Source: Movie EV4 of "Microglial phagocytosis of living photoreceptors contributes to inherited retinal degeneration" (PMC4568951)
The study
The authors examine how microglia, the resident immune cells of the retina, interact with rod photoreceptors in rd10 mice, a model of retinitis pigmentosa caused by a Pde6b mutation, using fixed tissue, live imaging, microglial depletion and drug treatments.

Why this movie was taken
It is one of several live recordings of microglia in the outer nuclear layer, the layer of photoreceptor nuclei. Retinal explants from rd10, CX3CR1-GFP/+ mice aged P21-24 were laid flat, photoreceptors up, at 32°C and filmed by confocal microscopy; movies are maximum projections of z-stacks. Green: GFP in microglia. Blue: Hoechst 33342, all nuclei in the layer. Red: propidium iodide, which enters cells in late apoptosis and is excluded by viable rods. Single panel, 9 frames, no scale bar. The printed clock runs from 0 to 8 sec, but the methods state one stack per minute, so the unit may really be minutes. A white arrow marks a blue nucleus beside the green cell in the first frame.

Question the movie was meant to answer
How do the microglial cell and the photoreceptor cells next to it behave over time?

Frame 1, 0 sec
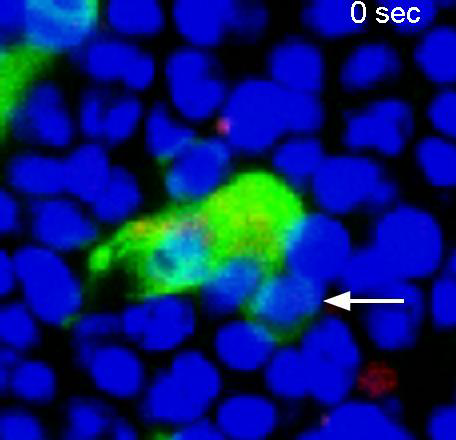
The outer nuclear layer is a tightly packed sheet of photoreceptor nuclei, mostly rods. In healthy retina, microglia stay largely in the synaptic layers, surveying with fine branches. In rd10 retina, faulty PDE6 lets cGMP build up and stresses the rods, and microglia move in among them. The recording can test whether these microglia only clear dead rods or also take up rods whose membranes still exclude propidium iodide.

The central GFP-expressing microglia is already handling two neighbours, with a swollen body and short, stout extensions instead of fine branches. Its cytoplasm rings the arrowed cell: a bright arm grips the side facing the body, a faint rim runs round the outside, and a thin veil of GFP lies over the nucleus, several times brighter than over the large uncovered nucleus beside it. In projection this is a nearly complete cup at the first time point. A thinner loop encircles another nucleus on the opposite side. The arrowed nucleus is rounded and shows no evident propidium iodide, so this cell, probably a rod, is not detectably in late death, though earlier stress or apoptosis would go unseen.

A propidium iodide-positive body lies nearby without visible contact. The microglia itself holds granules as bright in that channel as this body, and a second microglia does not, so they are more than GFP spillover: probably earlier cargo, or lysosomal autofluorescence, which is known in microglia of young mouse brain (PMC10624656). The Hoechst-stained body embedded in the cell could be its own nucleus or an ingested one. Because depth is projected, wrapping could be mere overlap; whether rim and nucleus move together will help decide.

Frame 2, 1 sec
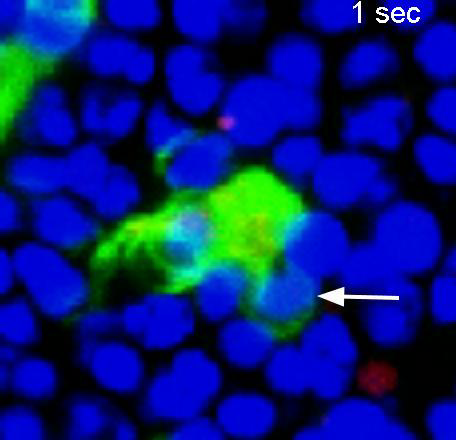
The microglia keeps hold of both encircled cells while rapidly remodelling the rest of its body. The arm gripping the arrowed cell runs more clearly from the cell body, between that nucleus and its neighbour, which has shifted away, and the faint rim still passes round the outside. Wrapping that persists while a neighbour moves favours real contact over chance overlap, though one interval cannot settle it. The nucleus remains rounded and without evident propidium iodide.

On the opposite side, the loop still runs round its nucleus, but GFP has become uneven, thick along one flank and faint on the far side. The microglia may be sampling several cells at once; in other rd10 recordings such process contacts are transient and only occasionally end in engulfment (PMC4958518).

The trailing arm's far end has lost its blunt tip and frayed, probably through actin-driven retraction and redistribution. The embedded Hoechst-stained material has resolved into a rounder body and a small separate fragment nearer the arrowed cell. The fragment could be DNA from earlier cargo; the larger body could be the microglia's own nucleus. Remodelling on this scale fits one minute better than one second, and companion recordings from the same study carry clocks in minutes.

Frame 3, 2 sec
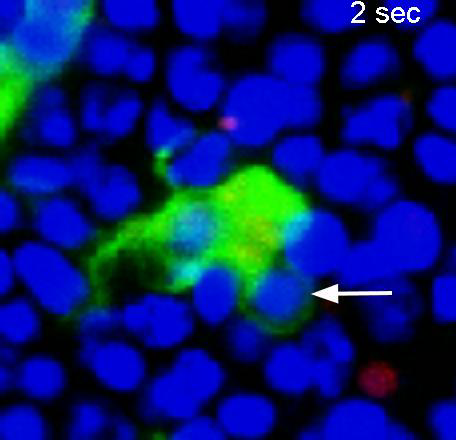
The microglia holds its cup around the arrowed cell without visibly enlarging it. The GFP-positive rim still runs round the whole nucleus, no brighter on the outer side than before, and the strong grip stays on the side facing the cell body. The gain is in position: the nucleus has edged slightly toward the arm's base and now stands apart from the large neighbour, so it looks rounder. A dim gap inside the rim could be the rod's own thin cytoplasm or a change in depth. The nucleus shows no evident propidium iodide, and the propidium iodide-positive body nearby remains untouched.

The opposite contact is loosening. Its loop has faded on the far side, leaving a bright-tipped hook along one flank of its nucleus, so this looks like sampling while the other cup stays closed in projection.

Inside the microglia, propidium iodide-channel granules have largely left the trailing arm and are now strongest in the body, including the base of the cup. This could be lysosomes or older cargo being carried inward, perhaps toward the place where a phagosome would form, but the movie does not identify them. The embedded Hoechst-stained body is rounder, and the small fragment lies separately beside it.

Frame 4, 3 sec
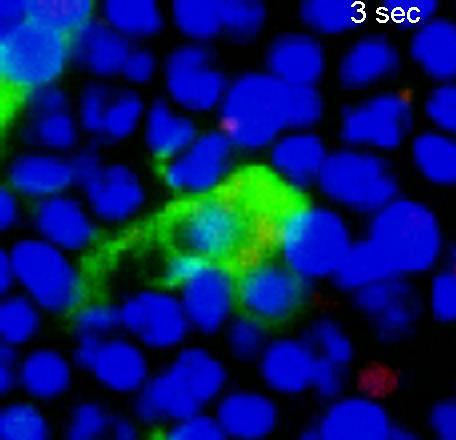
The microglia is beginning to draw the wrapped cell toward its body. The previously arrowed nucleus has moved inward by only about a tenth of its diameter, but the GFP-positive rim has moved with it while the large nucleus beside it has stayed put. Joint movement favours physical capture over chance overlap, and probably reflects actomyosin pulling on the cup. The rim is still faint on the far side and strong near the body, so enclosure is complete in projection, but a sealed phagosome cannot be confirmed. The nucleus remains without evident propidium iodide, and the propidium iodide-positive body is still ignored.

Inside the microglia, a GFP-poor space that was a small hole earlier has enlarged and gained a bright rim beside the embedded Hoechst-stained body, which has shifted away from it. This could be a vacuole or phagosome holding earlier cargo, or a gap between folds of cytoplasm. The trailing arm has spread outward, while the hook on the opposite side still borders one flank of its nucleus, so capture and exploration continue together. At the edge of the field, cytoplasm of a second microglia surrounds a rounded nucleus, which could be its own or another contact.

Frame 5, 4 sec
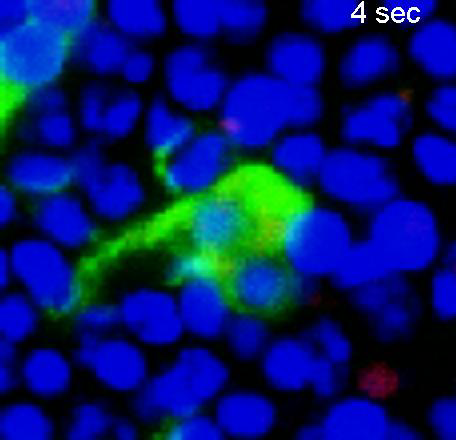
The microglia is now reeling in the captured cell in earnest, and it looks more like cargo of the cell body than something held at arm's length. Its nucleus has moved inward by about a third of its diameter, a larger step than before, and the GFP-positive rim has moved with it and brightened around its sides, while most neighbouring nuclei hardly move. This fits a wrapped cell being pulled inward, although projection still cannot prove that the cup has sealed. In other rd10 recordings, engulfed rods are likewise carried toward the microglial soma (PMC4958518). The nucleus remains round and without evident propidium iodide, so its capture precedes any detectable loss of membrane integrity.

The GFP-poor space beside the embedded Hoechst-stained body has largely filled in or opened into the pocket under the trailing arm, so a stable phagosome there looks less likely. The trailing arm has condensed from a ragged sheet into a smoother band, probably through cytoskeletal reorganisation. On the opposite side, the hook has again put a faint strand over the far side of its nucleus, almost restoring the earlier loop, so that second contact is being renewed and not steadily abandoned.

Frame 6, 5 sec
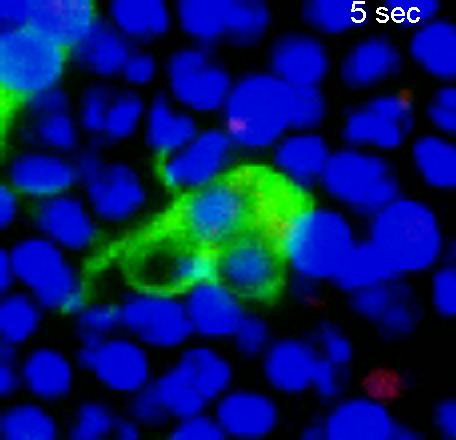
The microglia has pulled the captured cell into its main body while throwing a new loop of cytoplasm around a neighbouring space. The captured nucleus has made its largest move yet, about half a diameter inward, and GFP-positive cytoplasm has thickened on its outer side, as expected if the cup is closing behind it. In cultured macrophages, myosin-II contraction contributes to this closing step (PMC8585483); here it is only a plausible cause. A dim gap still separates nucleus from rim, perhaps the rod's own cytoplasm or a phagosomal space. The nucleus shows no evident propidium iodide, though sealing remains unproven in projection.

Beside it, a curved process now joins the cell body to the trailing arm, closing off the pocket beneath that arm within one interval. The ring surrounds a mostly Hoechst-free space, and the small Hoechst-stained fragment seen earlier in the cell body lies in its wall. It could be a large macropinosome, a cup around part of a cell, or simply arms meeting around a gap. The trailing arm's outer part has thinned, perhaps supplying cytoplasm.

The opposite hook has lost its far-side strand, so the second contact has opened again while the first deepens. The embedded Hoechst-stained body has shifted further from the ring, and GFP over it has fallen below that of the surrounding cytoplasm.

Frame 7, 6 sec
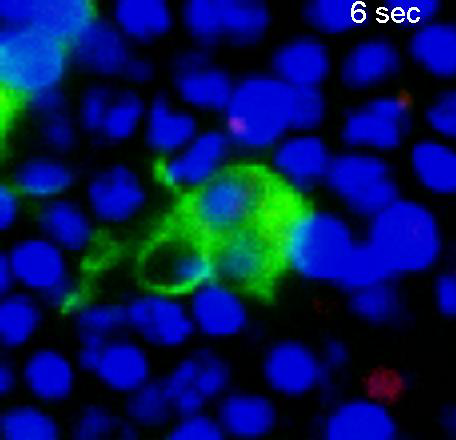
The microglia now has the captured cell deep within its cytoplasm. The nucleus has moved slightly further inward, and GFP-positive cytoplasm has filled most of the dim gap around it and veils its Hoechst signal, as expected if the phagosome has closed and is sinking into the cell. Its Hoechst signal has dropped by about two-fifths while most free nuclei kept theirs, so the change is partly local. Some free nuclei on the same side also faded, so movement out of the imaged depth may explain it; neither compaction nor digestion can be inferred. It still shows no evident propidium iodide.

The neighbouring ring has persisted, becoming shorter and rounder as its outer edge moves toward the body, while the Hoechst-stained fragment stays where it was and now sits against the inner wall. Persistence favours a vacuole or second cup, perhaps holding part of a cell, over arms meeting around a gap.

The trailing arm's bridge to the body has faded, leaving a ragged outer part, probably as cytoplasm withdraws. The opposite hook has shortened to a stub beside its nucleus. The embedded Hoechst-stained body has shifted further from the ring, and GFP is now lowest over the body itself. The propidium iodide-channel granules have faded sharply while the dead body outside has not, so they have left the imaged depth or lost signal.

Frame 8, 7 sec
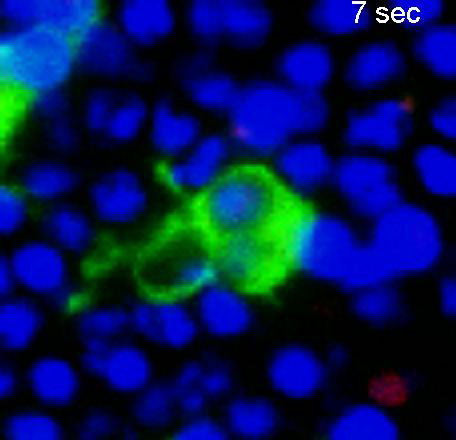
The microglia is rounding up around what it holds. The captured nucleus is now barely visible under GFP-positive cytoplasm and has moved only slightly, so the fast inward pull is over. The ragged edge beyond it has become smoother, consistent with deeper internalisation or a change in depth.

The embedded Hoechst-stained body of uncertain identity is again the centre of a GFP-poor disc, with a narrow margin and a bright cytoplasmic rim outside it. This resembles an ingested cell in a phagosome. Against that, it is the only other full-sized nucleus enclosed in the microglial body, and the brightest cytoplasm contains no further Hoechst signal. If it were cargo, the microglia's own nucleus would have to lie outside the imaged depth. Low GFP over it could also arise if the imaged slice now cuts through a nucleus with less cytoplasm above and below. Faint propidium iodide-channel speckle there is too weak to show death.

The neighbouring ring has widened and lost its even rim while keeping its fragment, so it is still deformable and perhaps not sealed. The trailing arm's faint link to it has returned, so the arm is not simply withdrawing. The opposite process remains a short stub, no longer enclosing its nucleus.

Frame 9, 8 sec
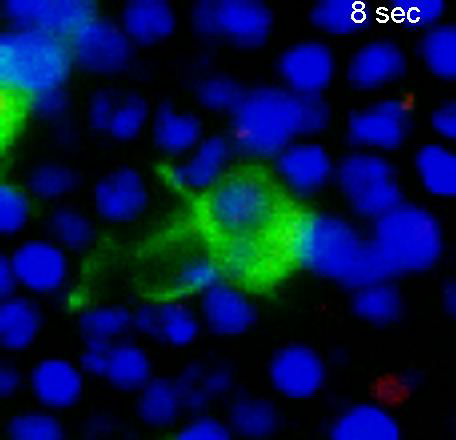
The microglia keeps its captured cargo inside the body while its thin outer processes continue to change. The captured nucleus remains only a faint Hoechst patch beneath GFP-positive cytoplasm, almost stationary, with no evident propidium iodide and no sign of release. The propidium iodide-positive body is still uncontacted. Across the movie, this fits engulfment of a cell, probably a rod, before detectable membrane failure, although earlier apoptotic signalling and incomplete sealing are not excluded. In other rd10 recordings, engulfed rods sometimes become propidium iodide-positive inside the microglia (PMC4958518); nothing like that is seen here before the recording ends.

GFP and Hoechst both dim across much of the field in this interval, so a depth shift or signal loss contributes to the changes. The GFP-poor disc around the embedded Hoechst-stained body keeps the same contrast with its surroundings as before, although its rim looks dimmer, so its identity is no clearer: earlier cargo or the microglia's own nucleus.

The neighbouring ring has lost definition on its outer side but keeps its lower arc and fragment. It may have opened, or its outer wall may have left the imaged depth. The trailing arm has thinned to a bright tip, while the opposite process is a straight strand that no longer follows its nucleus, so that cell was contacted and let go.

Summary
In rd10 retina, stressed rods share the outer nuclear layer with activated microglia, which can engulf cells using contractile membrane cups. At clock 0 the central microglia already ringed the arrowed nucleus in projection, so the start of wrapping was not filmed. The cup held with little change until 2. Between 3 and 6 nucleus and rim moved together toward the microglial body, fastest between 4 and 5, while most neighbours barely moved. This indicates physical capture, probably by actomyosin pulling. From 5 GFP-positive cytoplasm thickened behind the nucleus, and at 8 only a faint Hoechst patch remained, with no sign of release. In all the nucleus travelled a little over one diameter and never showed evident propidium iodide. A thinner loop around a second nucleus, present at 0, opened, almost re-formed at 4, then withdrew. A ring formed at 5, rounded at 6, then loosened. Depth shifts contributed to late fading, so digestion cannot be inferred. Companion recordings carry clocks in minutes, and these shape changes suit minutes.

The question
The movie answers this partly, but well for the main event. The microglia holds, draws in and retains a neighbouring cell that excludes propidium iodide, best seen at 0, 4, 5 and 6, with retention at 8. A second encircled neighbour is let go, and most others stay outside, including a large nucleus overlapping the microglial edge throughout. In other rd10 recordings too, most contacts are transient, and engulfed rods are carried toward the soma (PMC4958518). The captured cell contributes no visible movement of its own. The movie does not show that the cell was healthy: exposed phosphatidylserine or early apoptosis would be invisible. Nor does it prove that it was a rod, that the phagosome sealed in three dimensions, or that engulfment killed it. It records one main event.

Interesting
1. The microglia encircled two nuclei at clock 0, kept one and released the other, and never touched the nearby propidium iodide-positive body. Commitment may depend on local "eat-me" signals or on how firmly the cup grips, not on proximity or late death. The two outcomes are clear, the cause is not; label phosphatidylserine live, block its recognition, and score many contacts.

2. The ring at 5–8 closed off a mostly Hoechst-free pocket under the trailing arm, beside a small DNA fragment that was already in the microglia by 1. It could be a macropinosome, or a cup around part of a cell. The ring is clear at 6, but its later loosening may be depth. Fluid dextran, a rod membrane label and volumetric imaging would separate these.

3. The embedded Hoechst-stained body moved well over one nuclear diameter within the microglia as the captured cell came in, and became GFP-poor from 5. It could be the microglia's nucleus displaced by cargo, or earlier cargo, implying serial engulfment. No other enclosed full-sized nucleus is visible apart from the captured one, which favours its own nucleus. Bright propidium iodide-channel granules at 0–5 separately suggest earlier meals or lysosomal autofluorescence. Use a microglial nuclear reporter, rod labelling and phagosome acidification dyes.

